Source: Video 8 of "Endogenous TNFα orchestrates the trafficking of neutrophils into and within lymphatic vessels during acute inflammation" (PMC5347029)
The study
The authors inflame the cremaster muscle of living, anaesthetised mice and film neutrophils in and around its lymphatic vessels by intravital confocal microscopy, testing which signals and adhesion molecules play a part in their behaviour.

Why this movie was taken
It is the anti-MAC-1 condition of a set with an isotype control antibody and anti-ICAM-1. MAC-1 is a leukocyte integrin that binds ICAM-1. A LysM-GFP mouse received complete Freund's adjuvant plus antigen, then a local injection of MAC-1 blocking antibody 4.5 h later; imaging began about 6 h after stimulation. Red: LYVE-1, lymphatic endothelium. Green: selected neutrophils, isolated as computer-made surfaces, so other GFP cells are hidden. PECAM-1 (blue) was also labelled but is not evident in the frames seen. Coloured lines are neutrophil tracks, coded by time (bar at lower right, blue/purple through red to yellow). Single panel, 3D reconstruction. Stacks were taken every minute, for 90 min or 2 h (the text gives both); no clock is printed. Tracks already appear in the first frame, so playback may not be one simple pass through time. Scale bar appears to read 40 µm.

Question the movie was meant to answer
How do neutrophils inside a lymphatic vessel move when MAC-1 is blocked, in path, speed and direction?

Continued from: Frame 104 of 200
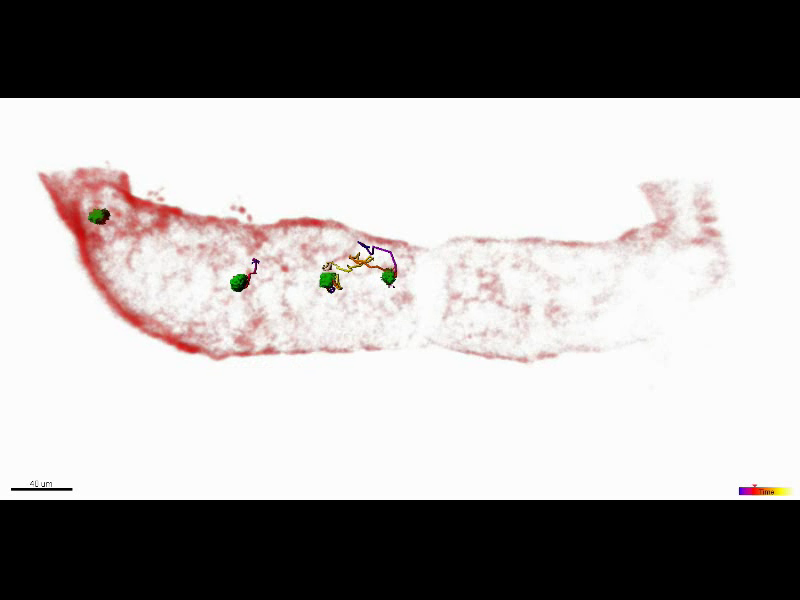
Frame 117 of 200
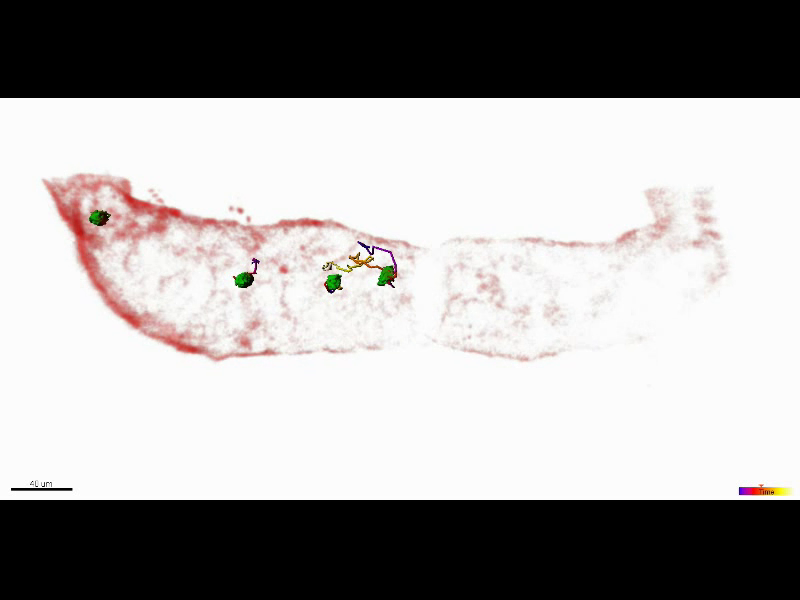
The neutrophil nearest the constriction has not resumed travelling but is still working at its front and rear. It edges about 6–7 µm toward the constriction and the upper wall, stretches to about 19 µm with lobes on either side, then settles on the lobe farther from the constriction, ending only 1–2 µm from its start. This probably reflects protrusions that grip too weakly to sustain a run, as expected if MAC-1 is needed to hold ICAM-1, though cells probing for direction can look similar and the reconstructed surface exaggerates outline changes.

The left-half neutrophil has stopped moving away and comes back by 3–5 µm, and the third shifts about 4 µm the same way. A LYVE-1 patch between them barely moves, so this is not simply the vessel sliding, but small lymph movement or detection error could produce such steps. The left-branch cell remains in place.

All four are therefore confined through this interval, probably 12–16 minutes, with retained shape change but almost no net progress.

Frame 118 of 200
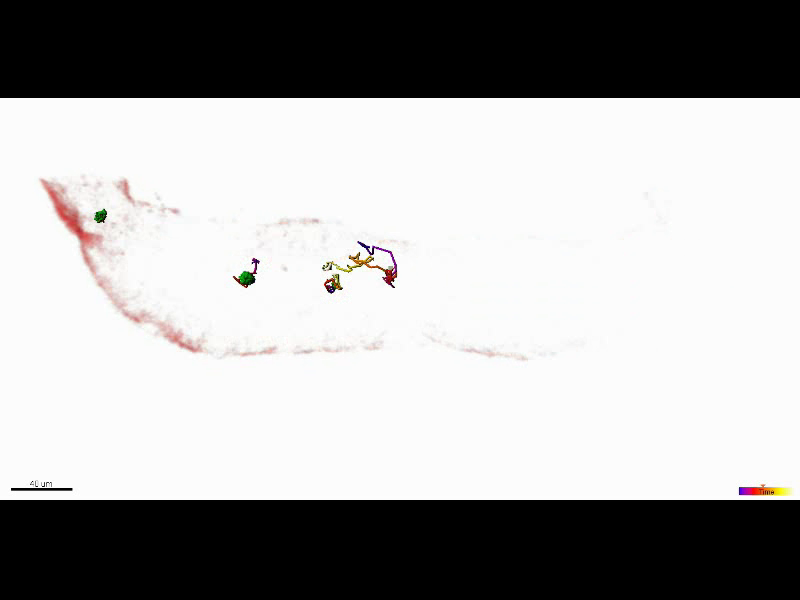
The two neutrophils nearer the constriction have probably not left the lymphatic; their GFP likely became too weak to rebuild as surfaces. Both vanish in one step as LYVE-1 thins along the vessel and the left-branch cell's surface shrinks, while the time marker barely advances. Both tracks also continue to later times, so detachment and washout with lymph are unlikely. The two remaining cells shift only about 1–2 µm.

The missing cells uncover their paths. The long track is knotted within about 10–15 µm in the colours matching the present time, which supports the stall, and its later colours lead back away from the constriction. The third cell's path loops within roughly 12 µm from early to late times, so it stays local for most of the record. Such stalls and loops fit poorly sustained crawling without MAC-1, though the control must show whether they exceed normal pausing.

Because these surfaces depend so strongly on signal, the lobes I read as weakly gripping protrusions at frame 117 are less secure.

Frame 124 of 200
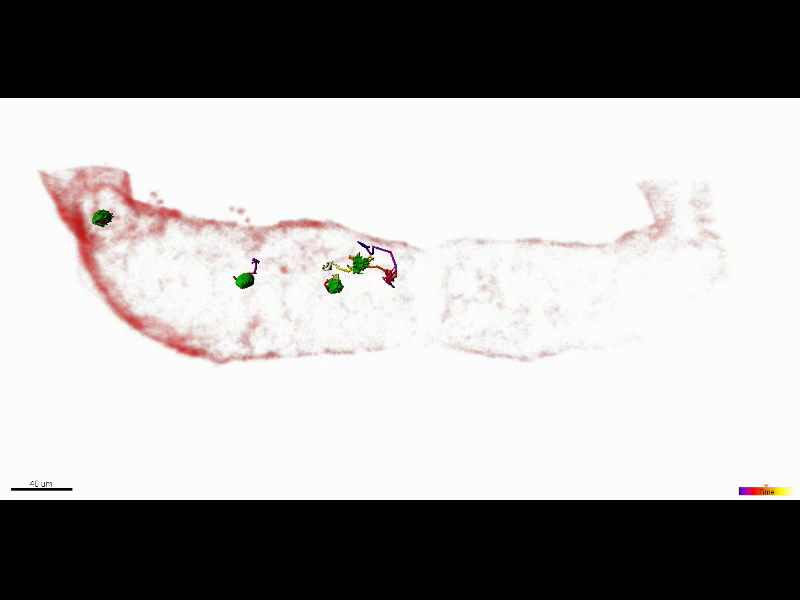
The neutrophil nearest the constriction breaks out of its stall and crawls away from the constriction, so without MAC-1 it can still restart but does not keep its earlier direction. When its surface returns, it already lies about 14 µm from the knot where it stalled, and it then covers roughly 6–7 µm more before slowing. That is about 20 µm in probably 8–11 minutes, or roughly 2–3 µm/min, slower than its first run. Its neighbour, about 20 µm away, stays put, as do the other two within 1–2 µm, so a shared lymph surge or tissue shift is unlikely. The cell has probably re-formed its front on the opposite side, gripping through LFA-1 or other adhesions.

The return of both missing cells as LYVE-1 strengthens confirms weak detection rather than washout; the left-branch cell's larger surface has the same cause. One neutrophil making brief, reversing runs while three stay local fits poorly sustained crawling, but normal neutrophils also reverse, so the control remains decisive.

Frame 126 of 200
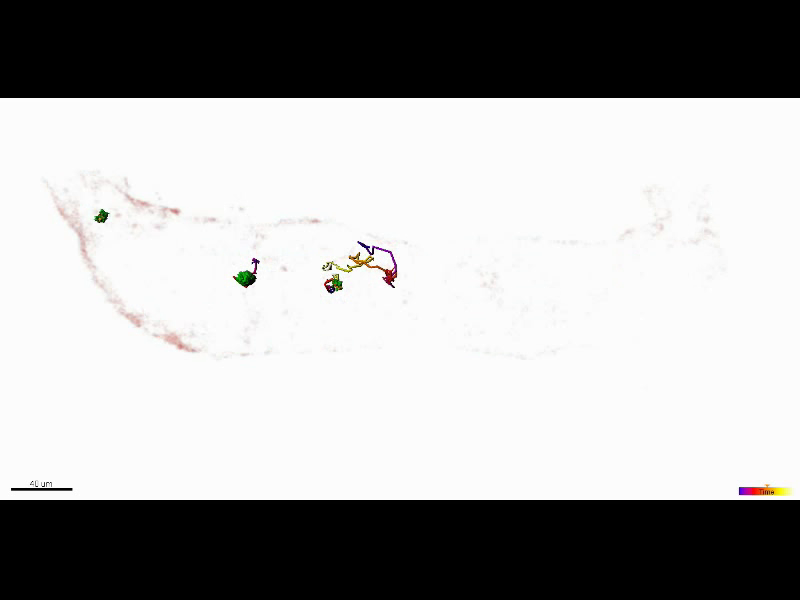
The neutrophil nearest the constriction has probably not detached, even though its surface vanishes. LYVE-1 thins along the whole vessel in the same step, and the third and left-branch cells shrink as surfaces while shifting only about 1–2 µm. The missing cell's track also continues to later times. GFP probably fell below detection again, so the smaller cells are not rounding up or dying, and the left-half cell simply stayed bright enough to rebuild.

The uncovered path shows that this neutrophil's latest run leads into a stretch of back-and-forth movement. Colours near the present time criss-cross within about 15–17 µm, and later ones lead roughly 20 µm farther from the constriction before another tight knot. The cell therefore alternates directed runs with local reversals. Without MAC-1, other adhesions may support movement without sustaining it, although fluctuating surface centres could exaggerate the criss-crossing.

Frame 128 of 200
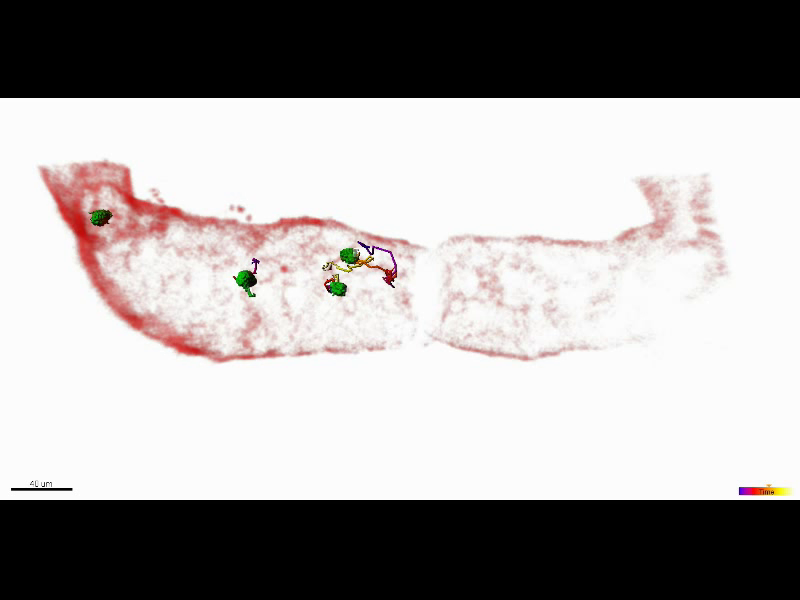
The neutrophil nearest the constriction has kept moving while undetected and is still attached or at least held in place. Its surface returns about 10 µm farther from the constriction than where it was last seen, within the criss-crossed part of its path, with the latest part of its track still ahead. That is expected if its GFP had only fallen below detection and the cell had not washed out. LYVE-1 strengthens along the whole vessel in the same step and the left-branch and third cells regain size, so none of this is growth or spreading.

The left-half neutrophil keeps its body within about 1 µm but gains a thin extension roughly 8–10 µm long. It points away from the cell's earlier path, so it looks more like a probing protrusion than a rear dragged behind, and the track shows no later travel that way. A neighbouring GFP cell or fragment merged into the surface at higher signal is equally possible. If real, it would mean that without MAC-1 this cell can still extend but does not follow with its body.

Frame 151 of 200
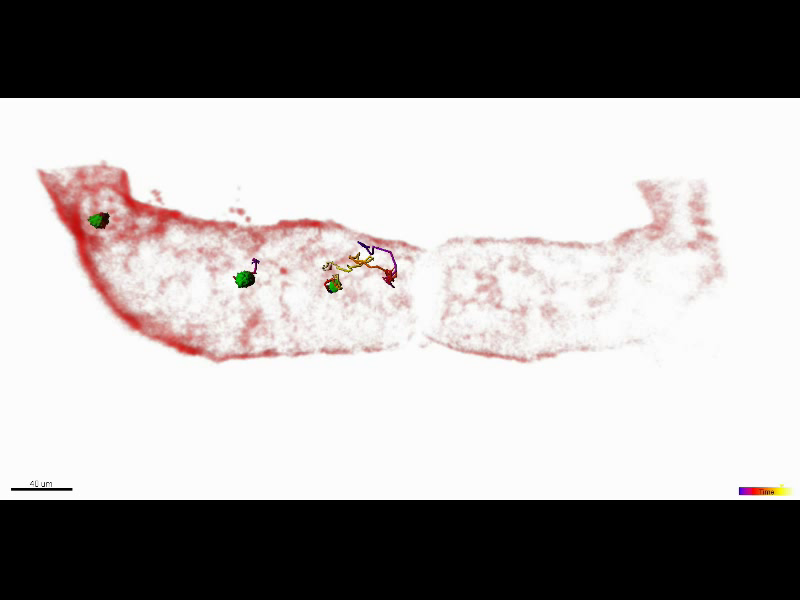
The neutrophil nearest the constriction is crawling back and forth, so without MAC-1 it can move without getting anywhere. Its body travels about 15 µm back toward the constriction, pauses briefly, then returns about 16 µm on a slightly different line, ending roughly 6–10 µm from where it began. The other three stay within about 1–5 µm and the vessel wall holds still, so tissue movement is unlikely. Because the excursion exceeds a cell diameter, the criss-crossed path is not merely surface jitter. Probably the cell keeps rebuilding its front on opposite sides, using LFA-1 or other adhesions, although gentle lymph oscillation could contribute.

The left-half cell's extension is gone by the next view and does not return, so a brief protrusion or merged fragment remains possible, but not sustained probing.

At the end the mobile cell vanishes and the third shrinks while LYVE-1 holds fairly steady. Its track continues to later times, so lost detection is again likelier than washout.

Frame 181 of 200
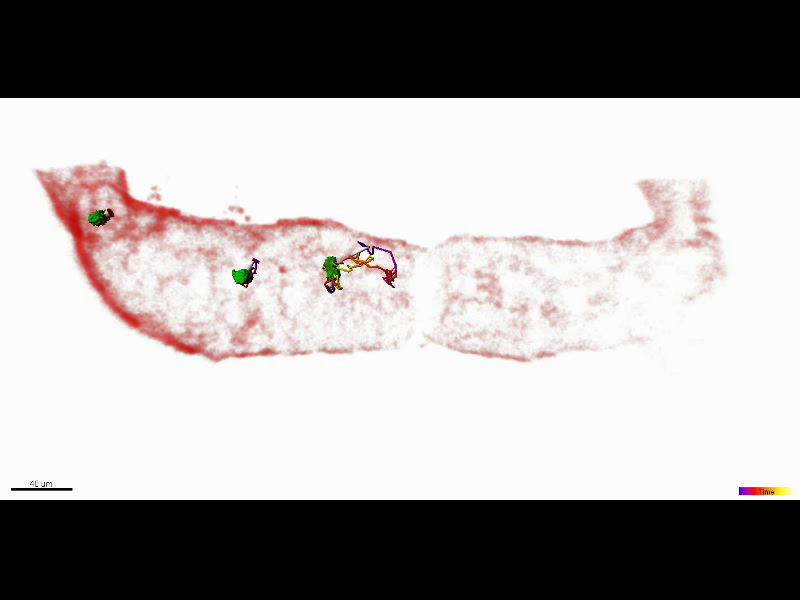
The mobile neutrophil makes one more run away from the constriction, then shuffles beside its neighbour. It is detected only intermittently during the run, reappearing first about 7 µm along and then about 15 µm farther on, at the late end of its own track, so it was not washed out. It then stretches about 6–7 µm away from the third cell and draws most of that distance back, finishing about 22 µm from its first position. Without MAC-1, it still polarises and moves, probably through LFA-1 or other adhesions, but gains little net distance.

The third neutrophil shifts about 6–7 µm toward it, and their surfaces come to touch. A shared attractant or direct contact could hold them together, but overlap in depth and signal-dependent outlines could look the same.

The other two stay put; their shifts of about 2 µm late on resemble that of the nearby vessel wall. The last stretch is a held view of the final time point with net displacements drawn in, so the stillness there is not arrest of the cells. One wandering cell and three local ones fit weakened, poorly directed crawling, pending the isotype control.

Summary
In inflamed cremaster muscle, LysM-GFP leukocytes, probably mostly neutrophils, surround and overlie a LYVE-1-positive lymphatic, with a dense group near a probable blood vessel. Neutrophils reaching the lumen can crawl on the endothelium, and MAC-1 is one of the integrins they may use.

Frames 2–63 show the whole population rearranging through the full record. Frames 64–80 return to the record's start; LYVE-1 is thinned and four neutrophils are isolated, then followed through the same record to frame 172, after which the final view is held. One crawls nearly 40 µm, toward the constriction and across the vessel, and stalls short of it. By frame 118, just over two-fifths along (about 38–51 min), its path is knotted there. It then reverses, patrols back and forth over about 16 µm, and ends beside a neighbour about 22 µm from its start. The other three stay local, though the left-half cell makes one 18 µm excursion early on. Frame 1 shows this end state, with four cells, two touching. Disappearing surfaces and fading LYVE-1 were probably detection or display changes.

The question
Largely answered by comparison. With MAC-1 blocked, the selected neutrophils still move, but their paths loop, reverse and stall (frames 76, 104, 118, 151, 181). The widest-ranging cell travels roughly 160–250 µm for about 22 µm net, a straightness near 0.1–0.15, averaging about 1.5–3 µm/min with runs of 4–6 µm/min. The four cells share no direction along the vessel. In the isotype-control movie (Supplementary Video 6), four neutrophils gain about 80–265 µm net before being lost, most near the ends of the imaged vessel; three run one way and one the other. In the anti-ICAM-1 movie (Video 7), the three cells followed throughout gain only about 22–30 µm. So MAC-1 blockade resembles ICAM-1 blockade: it shortens net travel and weakens persistence more than it stops movement. In mouse ear skin, neutrophils in lymphatics also reverse often without blockade, and anti-CD11b (MAC-1) cut their arrival in lymph nodes about fivefold (PMC4479041). One vessel and a few chosen cells per condition, unknown lymph flow and unproven intraluminal position keep this from being proof.

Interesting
First, the constriction is LYVE-1-poor and PECAM-1-rich (frames 34, 68), probably a valve; valve endothelium in human skin also expresses little LYVE1 (PMC12584878). The mobile neutrophil turns back about 20 µm short of its centre, and no tracked cell crosses. A valve might impede crawling, but one reversal is weak evidence. Stain for PROX1 and integrin α9, then compare many tracks near and far from valves, with and without the antibody.

Second, the neutrophils behave unequally: one repeatedly restarts while three remain local (frames 104–181). The mobile cell may use LFA-1 or have escaped full blockade. The difference is clear but its cause is a guess, and in ear skin blocking CD11a (LFA-1) did not reduce neutrophil exit through lymphatics (PMC4479041). Measure antibody bound per cell and add LFA-1 blockade.

Third, GFP bodies cluster for roughly 20 minutes and separate by frame 57, and two tracked cells end in contact at frame 181. Attraction between leukocytes could persist without MAC-1, but overlap in depth is a serious alternative. Use finer optical sections and a lumen mask, and block LTB4 receptors or CXCR2.

